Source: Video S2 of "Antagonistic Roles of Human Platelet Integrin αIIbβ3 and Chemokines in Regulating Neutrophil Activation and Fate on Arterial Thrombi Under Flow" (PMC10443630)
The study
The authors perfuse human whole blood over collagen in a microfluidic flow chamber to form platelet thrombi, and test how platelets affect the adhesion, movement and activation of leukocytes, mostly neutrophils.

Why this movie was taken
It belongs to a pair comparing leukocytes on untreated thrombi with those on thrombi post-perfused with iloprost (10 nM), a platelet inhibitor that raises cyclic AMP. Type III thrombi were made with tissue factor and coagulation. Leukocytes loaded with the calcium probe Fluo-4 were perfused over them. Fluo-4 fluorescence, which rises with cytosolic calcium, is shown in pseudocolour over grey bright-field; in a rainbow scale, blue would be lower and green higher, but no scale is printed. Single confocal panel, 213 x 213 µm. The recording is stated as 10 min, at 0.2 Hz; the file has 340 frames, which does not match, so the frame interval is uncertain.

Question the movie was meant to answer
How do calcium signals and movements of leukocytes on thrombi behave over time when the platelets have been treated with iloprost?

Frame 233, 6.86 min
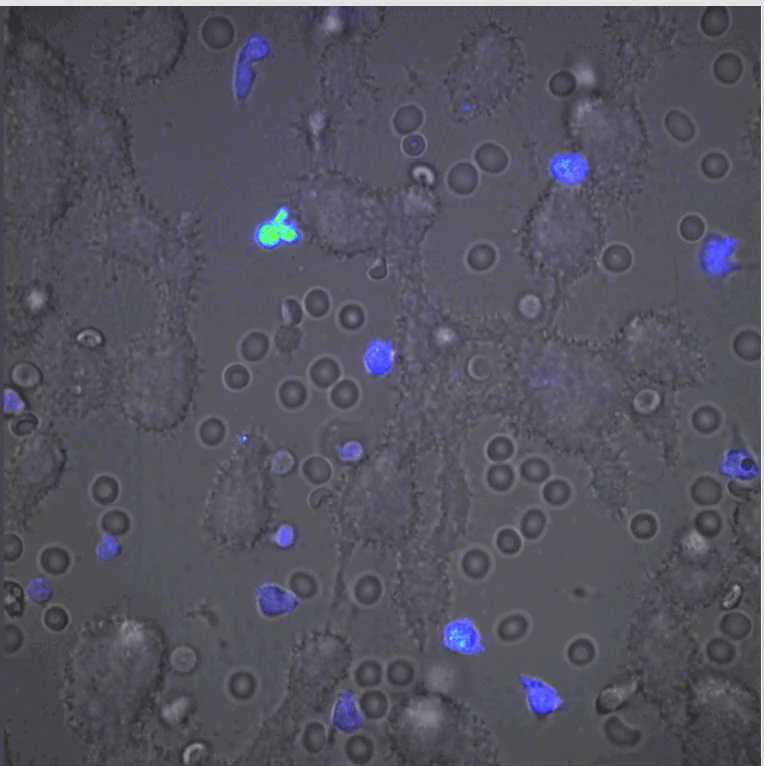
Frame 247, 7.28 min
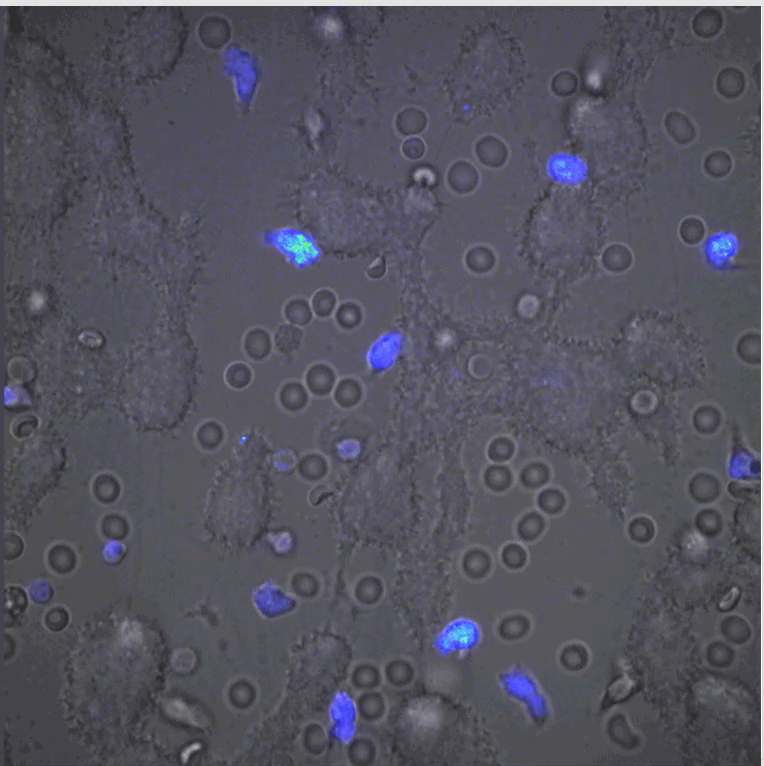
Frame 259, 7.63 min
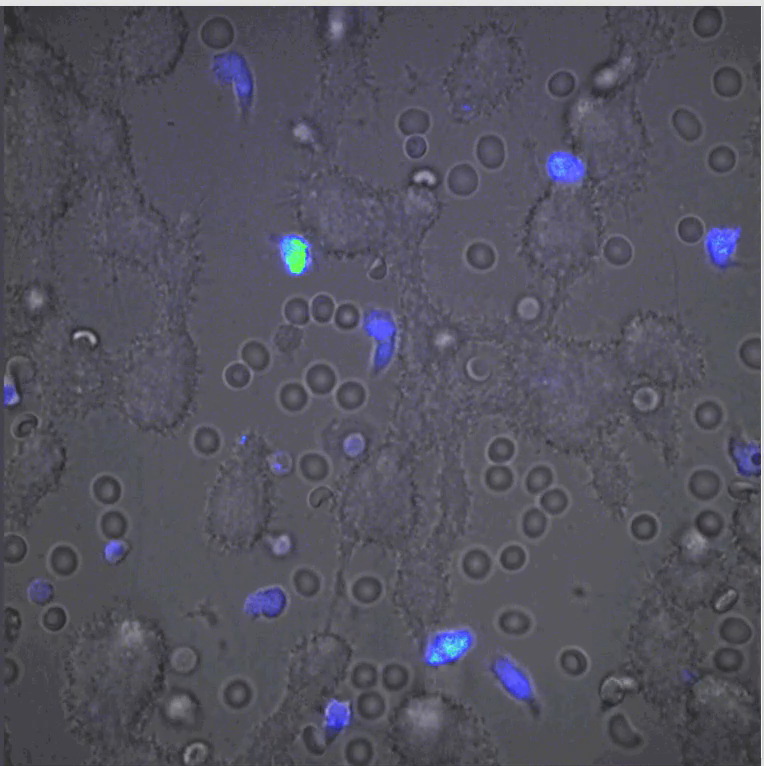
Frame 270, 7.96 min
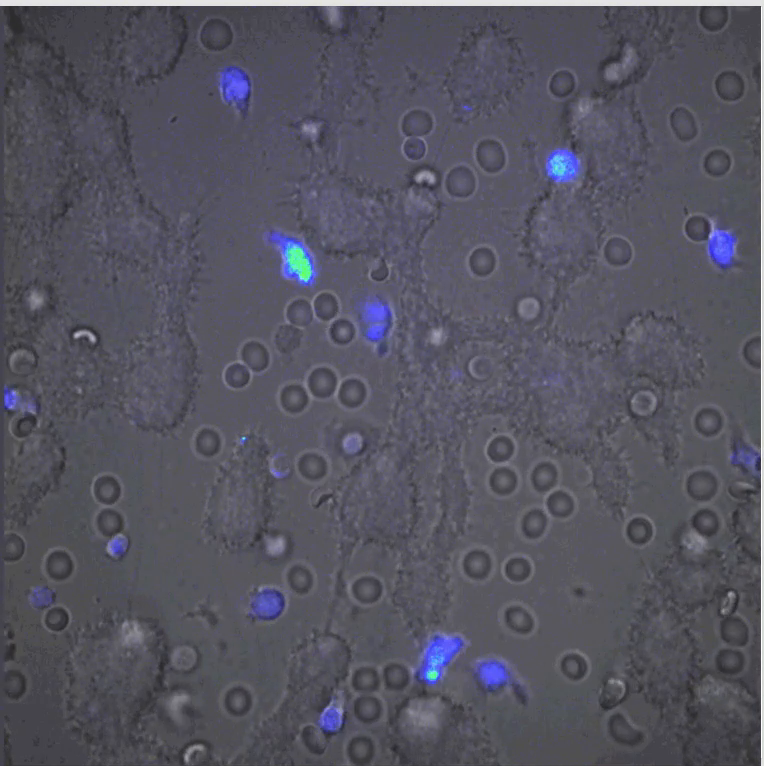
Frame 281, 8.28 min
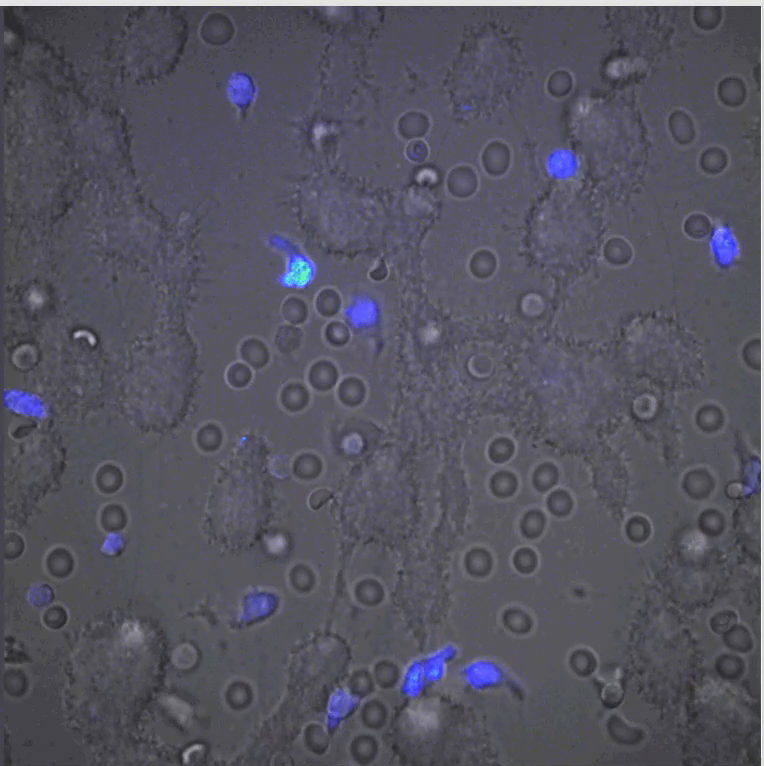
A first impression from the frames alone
Two separate pairs of leukocytes, each one calcium-raised and one calcium-low, close up in the same time window. Seen: from about 6.9 to 8.3 min the central cell leaves the thrombus edge it had probed for minutes and approaches the repeatedly bright cell. Their separation falls from roughly 46 to 22 µm by rough estimate from the sheets, and both move inward. In the same window the strand-tip cell and its neighbour go from roughly 28 to 16 µm. Both pairs then stay near that spacing to the end. In each pair one member has raised Fluo-4 and the partner is mostly low. The notes treat only the lower pair. Established: LTB4 synthesis by neutrophils is calcium dependent and relays recruitment. Inference: a calcium-active cell may release a short-range attractant that calcium-low cells follow, a miniature swarm. Against it, the field-edge and wedged cells do not converge, the strand-tip cell itself does much of the approaching, and two pairs can be chance.

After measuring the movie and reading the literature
White cells on a clot drift together
Two pairs of white blood cells crawling among clots came closer in the same minute or two, but one pair had already been that close at the start, two quiet cells closed in just as far, and quiet cells in this one film did not clearly steer toward calcium-active ones.

Neutrophils on a platelet thrombus crawl, stop, and flicker with calcium. The first reader saw two pairs, each with an active and a quiet cell, close up together, and proposed that the active cell calls the quiet one.

What would settle this cannot be run here. There is one usable film; of two others opened, none has an active-quiet pair with calcium. No receptor block or uncaging exists. Cause is untested.

The film is also not the iloprost film. The supplement prints its first frame as untreated control, and Figure 3A's control matches it late on, upper pair included.

The approaches are real. The upper pair goes from 45 to 23 µm and the lower from 27 to 16 µm, with background drift near 0.15 µm. But the lower pair began 17 µm apart with both cells quiet, separated to 32 µm, and returned. Below, only the quiet cell approaches; above, both move and the bright one moves first.

Calcium does not sort approaching from non-approaching pairs. In the same window 4 of 9 nearby pairs closed by 10 µm or more, one of them two quiet cells, and three of the four share cells gathering round one thrombus. Over the film, closures of 8 µm or more occur in 3 of 29 active-quiet and 1 of 16 quiet-quiet cases, or 4 of 24 and 3 of 20, or 3 of 26 and 2 of 15, depending on where windows start.

Quiet cells' steps lean a little toward the nearest active cell (0.154; 4 of 6 cells; p 0.04-0.06), but the lean is not clearly larger than toward quiet cells (p=0.165), and is 0.06 without the nominated approaches. A fairly strong artificial attraction is detected; a weak one could be missed.

Some results resist pure chance. Rotated tracks give a closure this large in 12.7% of searches, and two closing together in 61%, but four together in only 3.7%. All four paired cells sped up in the window. Lower-pair closing follows cell 8's calcium (r=-0.64; upper pair -0.06), although that cell's calcium rose when it stopped.

I read this as crawling around thrombi, partly independent and partly steered by a shared local cue. The source paper describes cells visiting adjacent thrombi, and thrombus-directed crawling is published. Calcium-active neutrophils attracting others is published for wound swarms; this film does not show it on thrombi.

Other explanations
(a) Shared thrombus-linked cue, about 35% (part of the above). For: cells 8, 9, 16 gather round one domed thrombus; the source paper and PMC11552338 report thrombus-directed behaviour. Against: the upper pair meets in a gap holding red cells, not plainly at a thrombus.
(b) Calcium-active cell attracts quiet neighbours (LTB4 or similar; the reader's idea), about 10%. For: small positive step bias; cell 3 0.39, cell 9 0.33, cell 12 0.34; threshold variant 0.179, p=0.023; lower-pair distance change against cell 8's calcium r=-0.64. Against: upper pair r=-0.06; cell 2 had been bright for over 6 min before cell 3 came, and moves first; cell 0, within 60 µm of cell 2, shows -0.09 over 28 steps and drifted 15 µm further off; high-low difference p=0.165; low-low 9-16 closes equally. The r=-0.64 is one autocorrelated pair, confounded with cell 8 stopping at the strand when its calcium rose.
(c) Cell 9 follows cell 8's route (trail guidance), about 7%: routes partly similar by eye; untested.
(d) Artefact, about 3%: drift at most about 0.15 µm, doubled frames cannot create approach, members move in different directions.

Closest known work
Nearest for the ordinary reading: PMC11552338 (opened, passages): human neutrophils among thrombi in flow chambers move toward and near thrombi; a model of thrombus chemoattractant reproduces 72% of cells' trajectories. Same setting; no calcium-sorted pairs in passages read.
PMC8819951 (opened, passages): granulocytes crawl step-wise around thrombi at 90-120 nm/s, with several target areas of attraction. The four paired cells here, 5.2-7.9 µm/min or about 87-130 nm/s, are comparable.
Nearest for the novel reading: PMC7372224 (opened, passages): in zebrafish wounds calcium-fluxing clustering neutrophils make LTB4 and drive swarming. Same: calcium-active cells attract. Differs: necrotic wound, clusters, LTB4 synthesis favoured in clusters over individual migrating cells.
PMC9038224 (opened, passages): review; early calcium-fluxing cells serve as centre of attraction; also covers human in vitro swarms.
PMC11201259 (title and opening only): calcium and LTB4 in human neutrophils.
Left as new: nothing shown; only the untested idea of a two-cell version on thrombi.

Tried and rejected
Drift, splices, flow. Iloprost effect: wrong label. Step bias with 100 µm radius 0.113, p=0.087; threshold 0.2, 0.179, p=0.023; toward calcium-low neighbours 0.005, p=0.48; several variants were tried and p values are uncorrected. Fixed-window null: one or more pairs closing 10 µm 36%, two or more 9%, three or more 1.3%, one of 20 µm 2.3%. Searched null: best closure p=0.127, two or more together 0.61, four together 0.037. Limits: 6 independent quiet cells; colour proxy for calcium; dim or unlabelled leukocytes untracked; merged masks split by watershed; nulls ignore thrombi as obstacles; high-calcium class comes from three cells (1, 2, 8), plus any brief rises of others. Not run: blind tracking in more control fields, LTB4 block, uncaging.

